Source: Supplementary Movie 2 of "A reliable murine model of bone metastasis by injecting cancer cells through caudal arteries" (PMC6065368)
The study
The authors look for an arterial route for delivering cancer cells to mouse bone marrow. They test injection into the caudal artery of the tail, comparing it with tail vein (intravenous, IV) injection for nanoparticles and with injection into the heart for cancer cells.

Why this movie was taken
It is one of a pair comparing the two tail routes, using fluorescent particles and no cancer cells. According to the file list this is the tail vein (IV) injection; Movie 1 is the caudal artery one. No label in the frames confirms the route. A living mouse receives 50 µL of ceramic nanoparticles through a cannula. Grey level is near-infrared II fluorescence from the particles (excitation 980 nm, emission 1530 nm; exposure 500 ms); brighter means more signal. Single panel with black side borders. No clock or scale bar is printed; the frame interval and mouse strain for this movie are not given. Many frames in the file are repeats.

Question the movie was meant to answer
After the injection, where in the field does fluorescence appear, how soon, and how bright does it become?

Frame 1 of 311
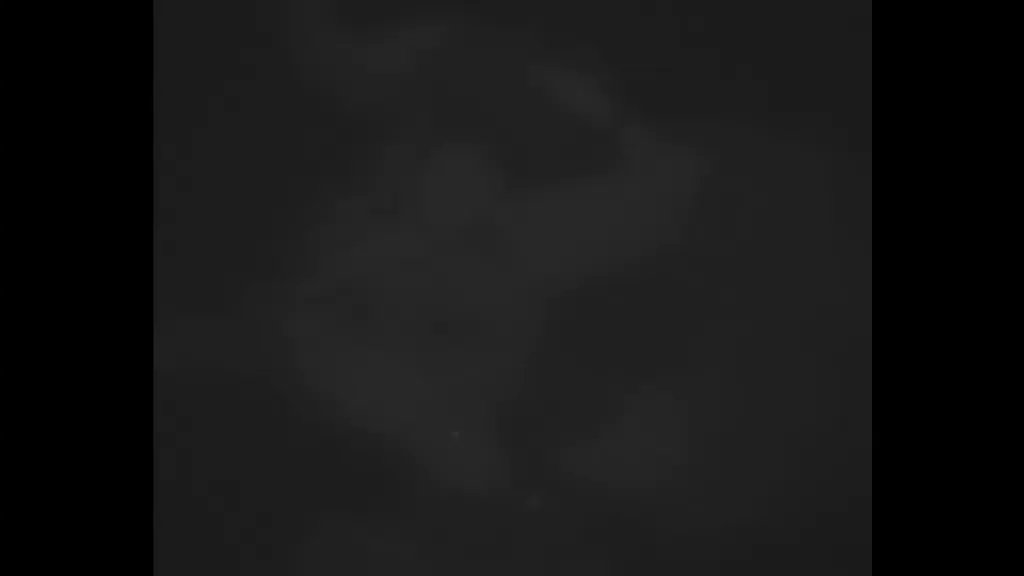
The system is a living mouse's circulation, about to carry fluorescent ceramic nanoparticles from the tail. Tail veins drain toward the heart: blood normally runs through the caudal vena cava to the right heart, crosses the lung capillaries, and reaches the hindlimbs only after the left heart pumps it down the aorta. Particles given by this route should therefore be diluted, and some may be held in the lungs or later taken up by liver and spleen macrophages, before any reach leg arteries and the sinusoids of the bone marrow. The caudal artery is a continuation of the aorta, so an injection pushed backward against its flow could enter the iliac and femoral arteries directly. This movie, listed as the vein route, tests how much signal the first path delivers to the imaged region, and how soon.

At present no vessel or organ holds a detectable particle bolus. The body shows only as a faint silhouette, probably the trunk with limbs, though the anatomy is too dim to name with confidence. That weak, diffuse glow is probably scattered excitation or stray light; tissue autofluorescence is small at wavelengths beyond 1500 nm in other work (PMC5622117), so it is the less likely source. It is the baseline for judging later arrival. The frame cannot show whether injection has begun outside the view.

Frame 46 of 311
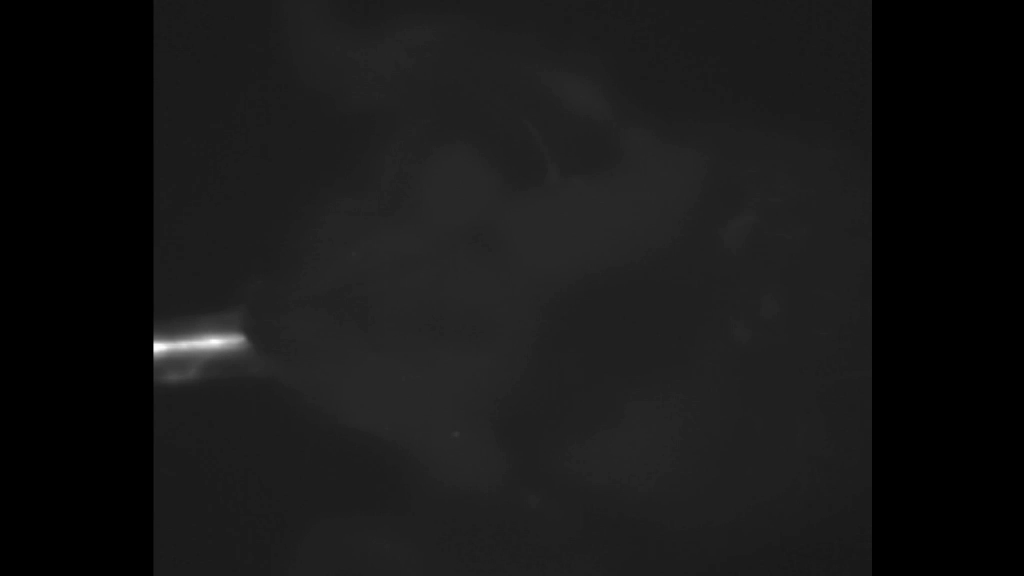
The particle bolus has entered the tail and is filling a vessel that runs to the tail base. A trace appears at frame 16, and by frame 21 the vessel is bright along its whole visible length. After frame 31 its outer part changes little, but the part next to the rump keeps brightening, by about a third up to frame 46, so particles are still arriving there. A second, fainter track shows beside it from frame 26, probably a parallel tail vein; a faint oblique link between the two by frame 36 favours cross-connections over leakage, without excluding leakage.

The bright column ends at the same place throughout, where the tail meets the rump. Probably the vessel dives under thicker tissue there, and blood from other veins dilutes the particles; a stalled bolus is less likely but not excluded. No bright continuation appears in the hindquarters. At frame 46 a faint line beside the bent limb and weak patches farther forward in the trunk emerge, possibly the first particles to reach the wider circulation. They are barely above baseline and need later frames to confirm them.

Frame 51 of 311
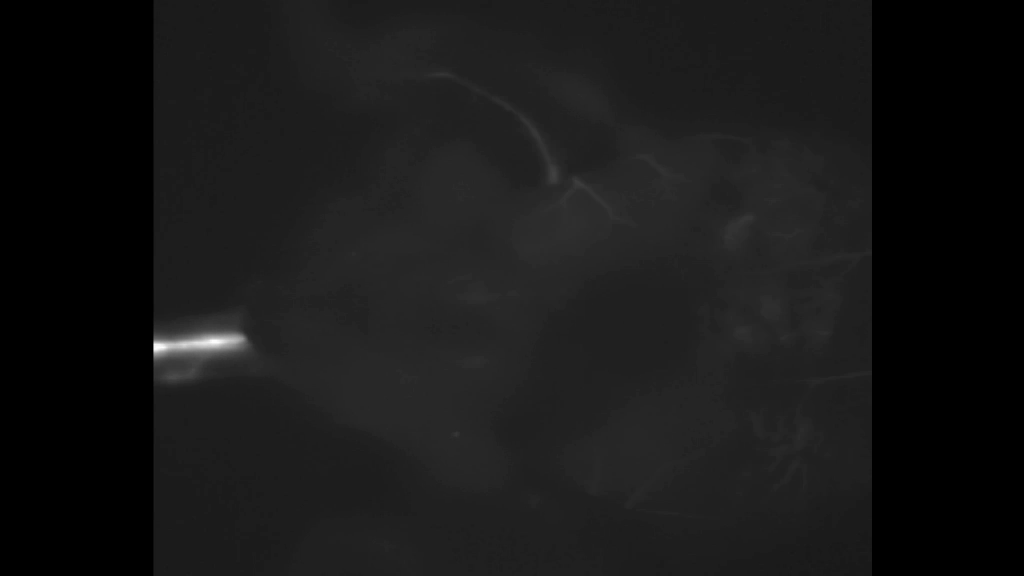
The particles have now reached the general circulation and are filling vessels across the body, so the faint limb line and trunk patches at frame 46 were real first arrivals. A long vessel in the bent limb, probably the saphenous or another femoral branch if this is the hindlimb, is now clearly outlined. Fine forked vessels have appeared along the flank, with branching tufts and hazy patches farther forward, perhaps in abdominal organs or overlying skin.

Limb and trunk fill over the same short interval, about 30 file frames after the first trace in the tail. If each distinct image is a separate 500 ms exposure, that delay is at least about 2 s, long enough for particles to return to the heart, cross the lungs and leave through the aorta; in other work brain veins lit about 3 s after tail vein injection (PMC5622117). In the companion movie listed as the caudal artery injection, leg arteries show in the same image in which the tail turns bright, also with no visible path from the tail base. The missing path therefore says little here, and the delay with joint limb and trunk filling is the better evidence against direct backflow. The heart and lungs are not identifiable, so their passage is inferred. The new vessels are probably arteries, though early veins cannot be excluded. All remain far dimmer than the tail vessel, as expected after dilution, although tissue depth also weakens the signal.

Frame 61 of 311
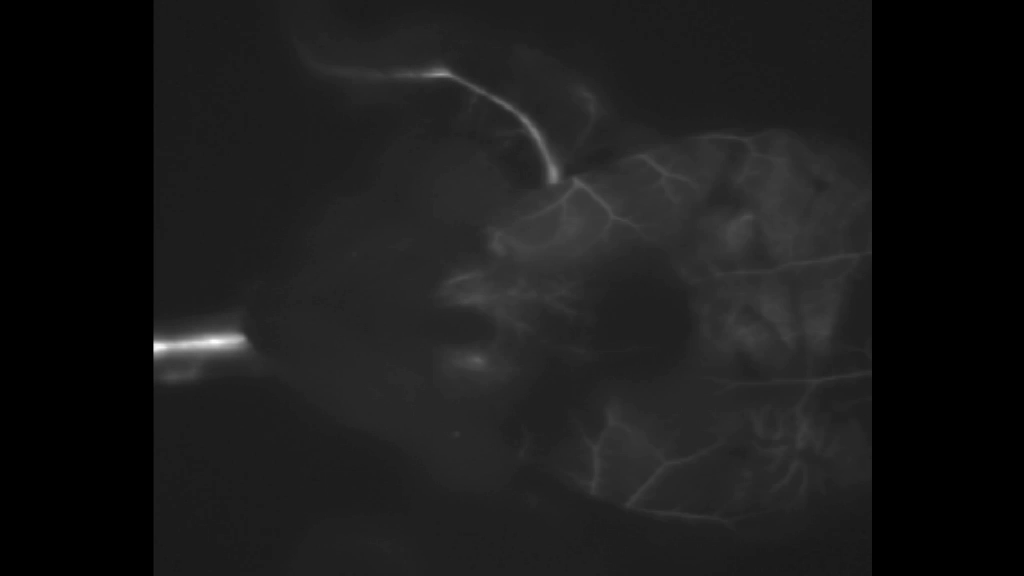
The arterial tree is still loading with particles that have passed through the heart and lungs, and the bolus is now spreading from trunk arteries into smaller branches. In the bent limb, probably a hindlimb, the main vessel brightens and becomes visible progressively farther toward the foot, with faint side branches. That order favours a saphenous or femoral artery over a draining vein, although the distal part may simply have been too dim to see earlier.

Forked vessels fill on both flanks, and long vessels run lengthwise on either side of the midline, probably epigastric branches in the belly wall. A haze rises between them, as expected when capillary beds and deeper organs fill. Perineal or groin tissue also brightens, while a rounded midline area stays dark, perhaps a urine-filled bladder.

The tail vessel hardly changes and remains brightest. The opposite limb shows no comparable vessel, possibly because of its posture. Bone marrow is not resolved, so its delivery cannot be judged.

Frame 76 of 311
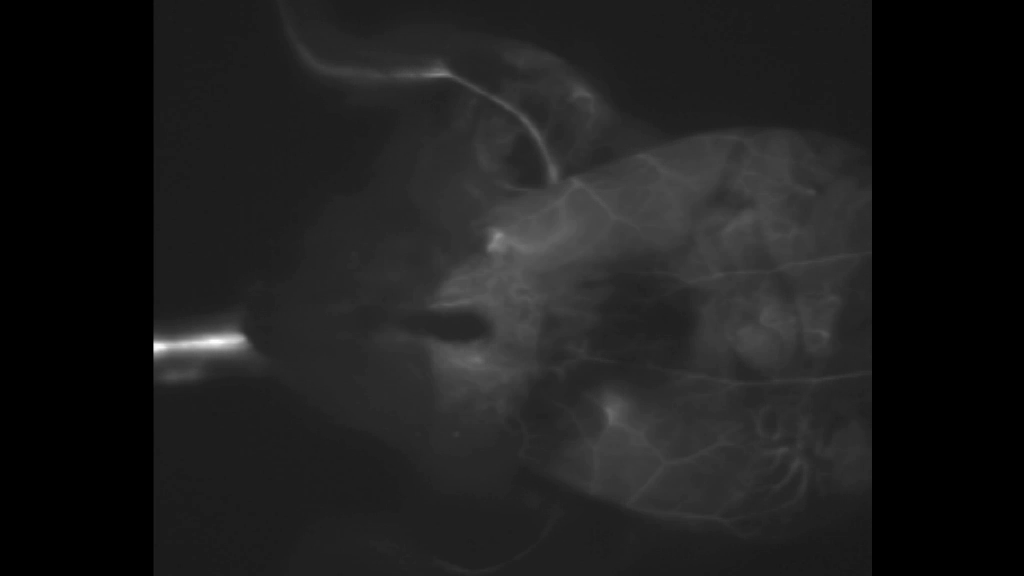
The particle bolus is passing from the arteries into the capillary beds. The limb vessel stands out from its surroundings only about half as strongly near the trunk as at frame 66, while its most distal visible course is slightly brighter than it was then. This strengthens the reading of an artery whose first-pass peak is moving outward.

Meanwhile haze rises steadily through the flanks, thigh and perineum, and the forked flank arteries lose contrast against it. Most of this haze is probably particles in microvessels and early veins, though scatter from deeper tissue contributes and some leakage cannot be excluded. Two focal spots intensify, one on each side near the groin, perhaps nipples or inguinal nodes. Rounded, folded structures in the abdomen, probably gut loops, also become clearer. The possible bladder region remains comparatively dark.

The tail vessel stays bright as the limb artery fades, and its end next to the rump is still brightening. Particles held in the vein would look like this, but so would slow continued injection. A faint vessel appears in the opposite limb from frame 71, so that limb is perfused too. Marrow remains unresolved.

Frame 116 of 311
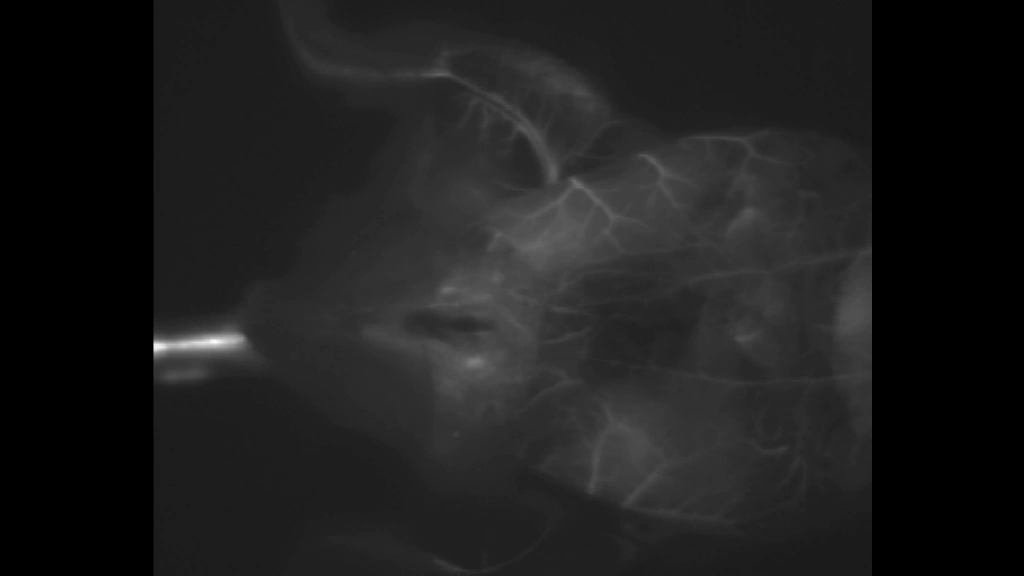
The circulation is moving from arterial to venous filling: particles have crossed the capillary beds and are collecting in draining veins. The limb artery dims, especially toward the foot, while a broader, softer track with comb-like side branches appears along its upper course, probably the companion vein and its tributaries. The flank forks regain contrast along the same paths, in places reaching twice their contrast at frame 76, likely veins running beside the arteries. The sharpest change falls between frames 91 and 96; without known timing, a skipped interval could make it look abrupt.

The groin spots and gut loops fade, so their signal was mostly passing blood rather than trapped particles. The gut loops are brightest between about frames 71 and 91; as they fade, a smooth midline region at the forward edge keeps rising to frame 116 and its border sharpens by frame 106. It is probably the liver, and gut first, liver second is the order expected of portal blood. Breathing or a shift of the organ into view could contribute.

Tissue bordering the dark slot in the perineum, probably the anal or genital opening, begins to brighten after frame 91, although the skin around it has levelled off. It probably fills more slowly than its neighbours. The tail vessel remains brightest, but its end next to the rump starts to fade after frame 106. Marrow is still unresolved.

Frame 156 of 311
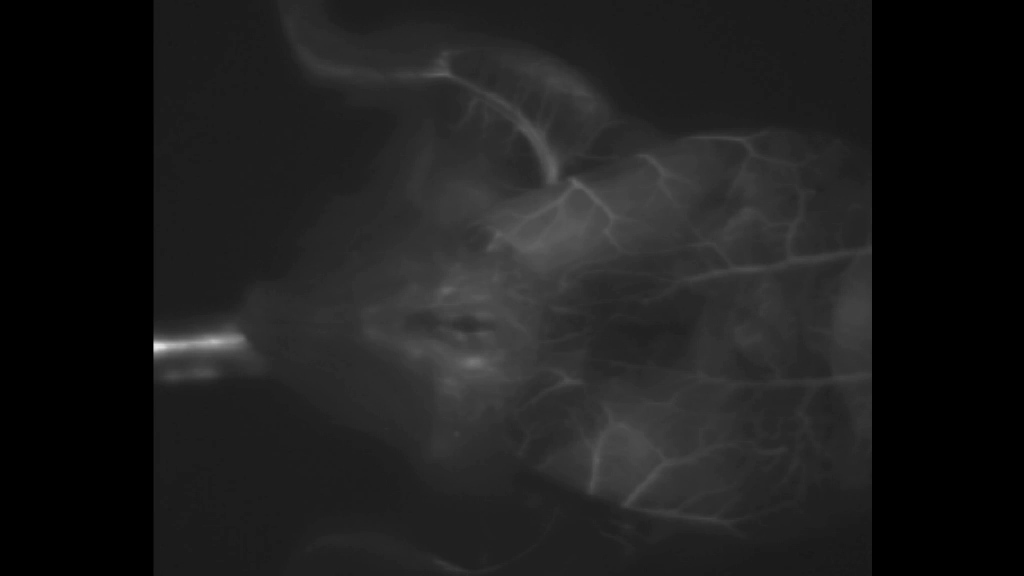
The circulation is in its venous phase, with blood carrying the particles gathering into progressively larger superficial veins. The long belly-wall vessel on the side of the bent limb roughly doubles its contrast between frames 116 and 156, and flank branches that were barely visible now join it. Its partner on the other side hardly changes, so the two sides drain at different rates. This converging pattern suggests belly-wall veins, probably beside the arteries seen earlier, although flow direction is not visible. In the bent limb, artery and companion vein remain two tracks along the thigh; the stretch next to the trunk brightens modestly.

The bright gut spot fades, consistent with passing blood. The probable liver peaks at about frame 121 and then loses about a quarter of its gain over baseline, as a passing portal wave would; early macrophage uptake gains no support, though breathing could also alter this signal. The border of the perineal slot keeps brightening while the skin around it stays level, so that tissue is still filling or collecting particles.

The tail vessel remains brightest, but most of its visible length loses about a quarter of its signal, so particles are now washing out of it. Delivery to marrow still cannot be judged.

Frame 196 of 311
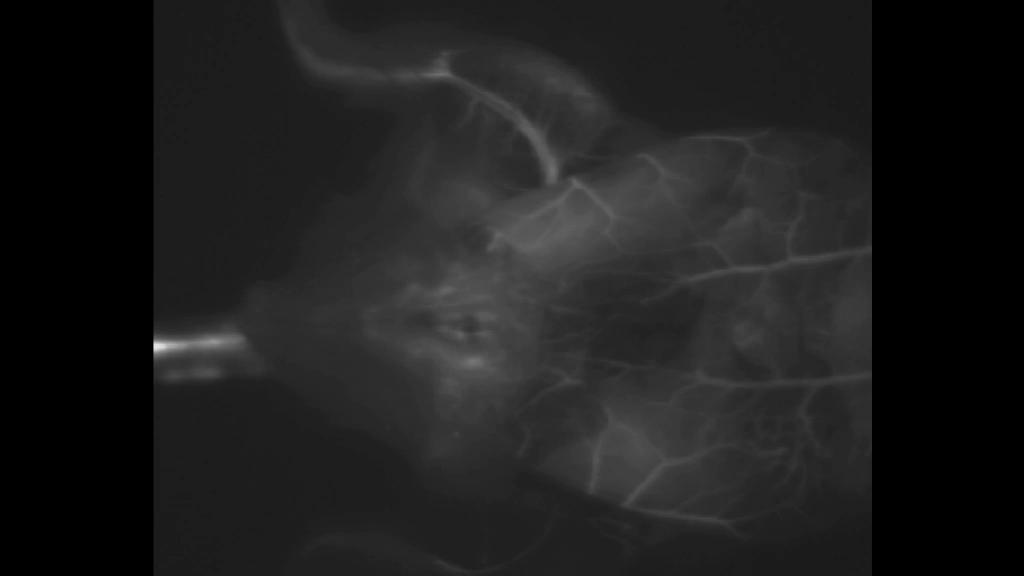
The circulation is still filling its veins, slowly and without a new bolus. The belly-wall vessel on the side away from the bent limb gains about half again in contrast, catching up with its partner, which gains less and stays stronger. In the bent limb the main track brightens from trunk to foot and the gap between artery and companion vein fills in, so venous blood now carries particle levels closer to arterial blood. The fine comb-like tributaries become less distinct.

Haze over the rump rises only slightly. Against it, the tissue around the perineal slot brightens strongly, and a patch at the base of the bent thigh begins to rise as well. Both could be slowly perfused venous pools or places where particles leak or collect; movement is unlikely, because the body holds still. The probable liver dims a little further and levels off, so macrophage uptake still lacks support. The possible bladder stays dark, giving no sign of particles entering urine.

The tail vessel remains by far the brightest, yet it loses nearly another fifth of its signal. Particles leaving it may be feeding the slow rise elsewhere. Marrow remains unresolved beneath this blood signal.

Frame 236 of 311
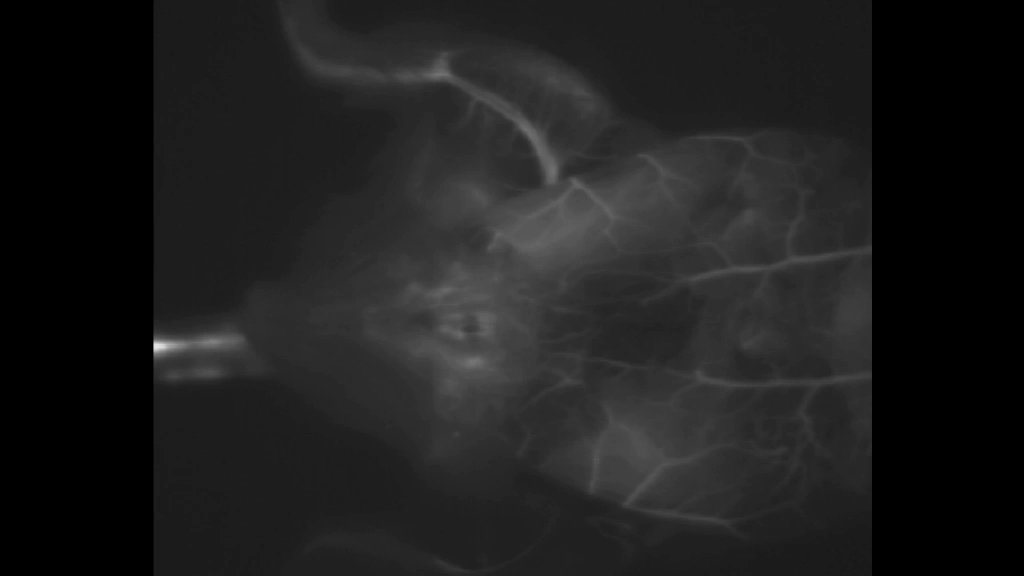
The circulation is nearing a steady state in some vessels but not all. The flank forks keep nearly the same paths and brightness, while the veins go on gaining: the belly-wall vessel away from the bent limb rises by about a third and now nearly matches its partner, and the companion vein in the bent limb becomes as bright as the artery beside it. Particle levels in venous blood are therefore still catching up, and nothing here shows clearance from blood.

Haze over the rump shows almost no further rise, as expected of filled capillary beds. The tissue around the perineal slot does not follow it: it keeps brightening and now forms a bright ring, and the patch at the base of the bent thigh rises too. The body is still, so moved skin is a poor explanation; slow venous filling, leakage or local retention all remain possible. The probable gut loops blur and change outline slightly, most likely through breathing or gut movement.

The probable liver shows no sustained brightening and the possible bladder stays dark, so neither uptake nor urinary loss is evident. The tail vessel still holds the strongest signal, mainly toward the injection side, while its stretch near the rump keeps fading. Marrow delivery remains unresolved.

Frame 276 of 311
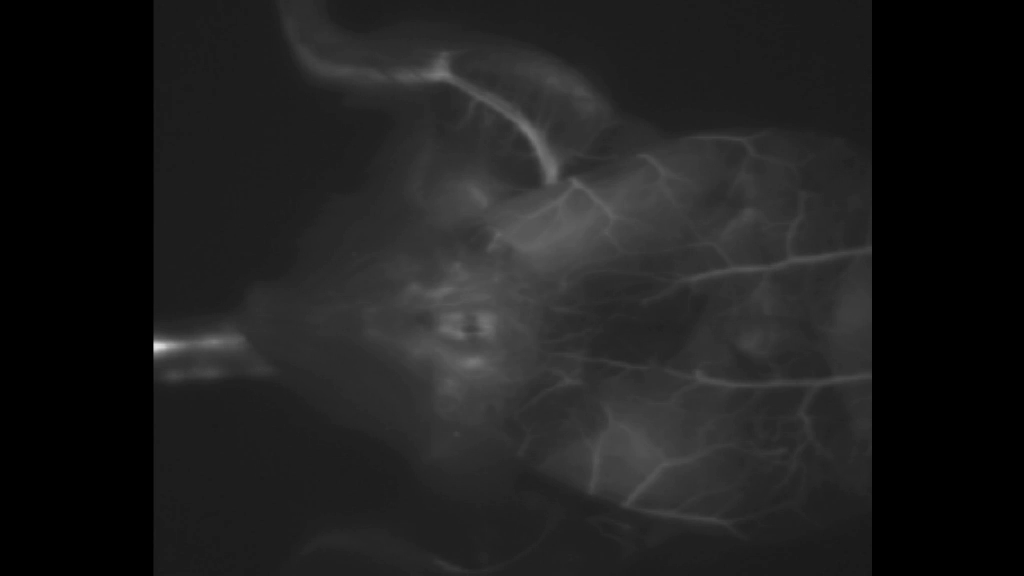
The circulation stays close to steady state in most of the trunk, with no new wave, while a few places keep gaining particles. In the bent limb the companion vein now outshines the artery, which barely changes; a wider vein holding similar blood would give more signal. The belly-wall vessels gain a little, mostly the one away from the bent limb, and the flank branches hold steady. No fall in blood level is visible. In other work, rare-earth nanoparticles built up in liver and spleen over 48 hours (PMC5622117), so a flat liver signal over a short recording does not exclude later uptake.

The perineal ring and the patch at the base of the bent thigh brighten again, nearly as much as in the previous interval, while the rump haze gains little. Their outlines stay in place, so a shift of the skin explains this poorly; slow venous filling or local accumulation fits better. The probable gut loops change outline without lasting brightening, as expected from breathing or peristalsis. The possible bladder stays dark.

The tail vessel is still brightest at its injection side, and its visible length loses about a tenth of its signal, so the retained fraction continues to wash out slowly. Marrow delivery remains unresolved.

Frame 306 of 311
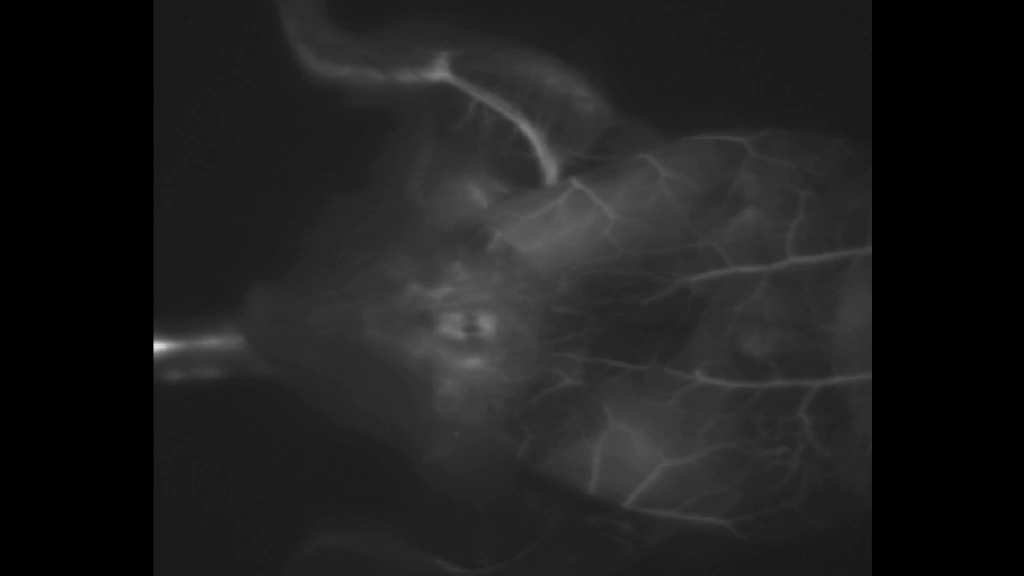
The circulation is close to level: flank branches and belly-wall vessels keep their brightness, so mixed particles still circulate without visible clearance. The remaining gains are smaller than before. The companion vein of the bent limb rises slightly, and the perineal ring and thigh-base patch rise more slowly, so they may be approaching a plateau. That suits slow filling of a venous pool, but leakage or local retention is not excluded. The probable gut loops shift faintly, as breathing or peristalsis would cause. The probable liver and possible bladder show no gain.

Across the movie, particles filled the tail vessel first, then limb and trunk arteries together, then capillary beds, and finally veins, some of which kept gaining to the end. This order fits venous return through the heart and lungs. The tail far outshone the body during the first pass, but it then lost more than half its signal along most of its visible length. By now the limb vessel near the trunk matches the tail's stretch near the rump, and only the tail segment toward the injection side stays clearly brighter. Part of the dose is therefore still held there. Without known timing, the exact delay cannot be given in seconds. Marrow was never resolved, so these frames show delivery to limb vessels, not to marrow.

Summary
A mouse's circulation carries particles from a tail vein to the right heart, through the lungs and out along the aorta. Heart and lungs were not identifiable, so this passage is inferred from the delay and order of filling.

The body was at baseline at frame 1. The tail vessel showed a trace at frame 16 and was bright by 21. Faint limb and trunk signals appeared together at frame 46, and clear vessels by frame 51. At frame 61 a narrow limb vessel, probably the saphenous or femoral artery, and forked flank arteries were loading; the limb artery peaked near frame 66. By frame 76 it had dimmed near the trunk while tissue haze rose, as the bolus entered capillary beds. By frame 116 a companion vein with comb-like tributaries had appeared, and the probable liver rose as the gut loops faded. Belly-wall veins then filled, first on the side of the bent limb (frames 126–176), then on the other (176–236). The limb's companion vein kept gaining to the end, while flank vessels and haze levelled off from about frame 196. The tail lost more than half its signal along most of its visible length, staying bright toward the injection side.

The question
The movie answers this partly. Fluorescence appeared first in the tail (16–21), then almost together in the bent limb and trunk (faint at 46, clear at 51–61), then in tissue haze and veins (76 onward). The limb lagged the tail's first trace by about 30 file frames; if each distinct image is a separate 500 ms exposure, that is at least about 2 s, but the true interval is unknown. During the first pass limb and trunk vessels were moderately bright and far below the tail; at the end the limb vessel matched the tail's stretch near the rump. In the companion movie listed as the caudal artery injection, leg arteries appeared in the same image in which the tail turned bright, and limb and groin vessels then saturated the display, which never happened to body vessels here. Baselines are alike, but equal display scaling is not confirmed. The pattern fits slower, diluted systemic delivery after vein injection. No label confirms the route, and marrow was never resolved.

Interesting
1. Tissue around the probable anal or genital opening brightens steadily from about frame 96 to the end, turning a dark slot into a bright ring. A patch at the base of the bent thigh follows from about frame 156. Neighbouring rump tissue hardly changes and the body does not drift, so moved skin is unlikely. The cause could be a slowly filling venous plexus, leakage or local retention. Confidence is high for the change, low for the cause. Test with longer imaging, histology and a dye confined to blood.

2. The tail vessel stays bright long after the limb artery's first pass, beside a second, weaker track, then fades from about frame 106 while veins elsewhere still gain. Slow flow, continued injection, wall adhesion or leakage could hold particles there, and their release may feed the late rise. Confidence is high for delayed washout, low for mechanism. Test with a saline flush, a recorded injection time and tail sections, measuring the dose left behind.

3. The probable liver rises after the gut loops (gut brightest at 71–91, liver near 121) and falls back by about 196. This suggests a passing portal wave with little early macrophage uptake, but breathing or position could contribute. Confidence is moderate for the order, low for the uptake reading. Test with full-liver imaging, timed blood samples and macrophage depletion.

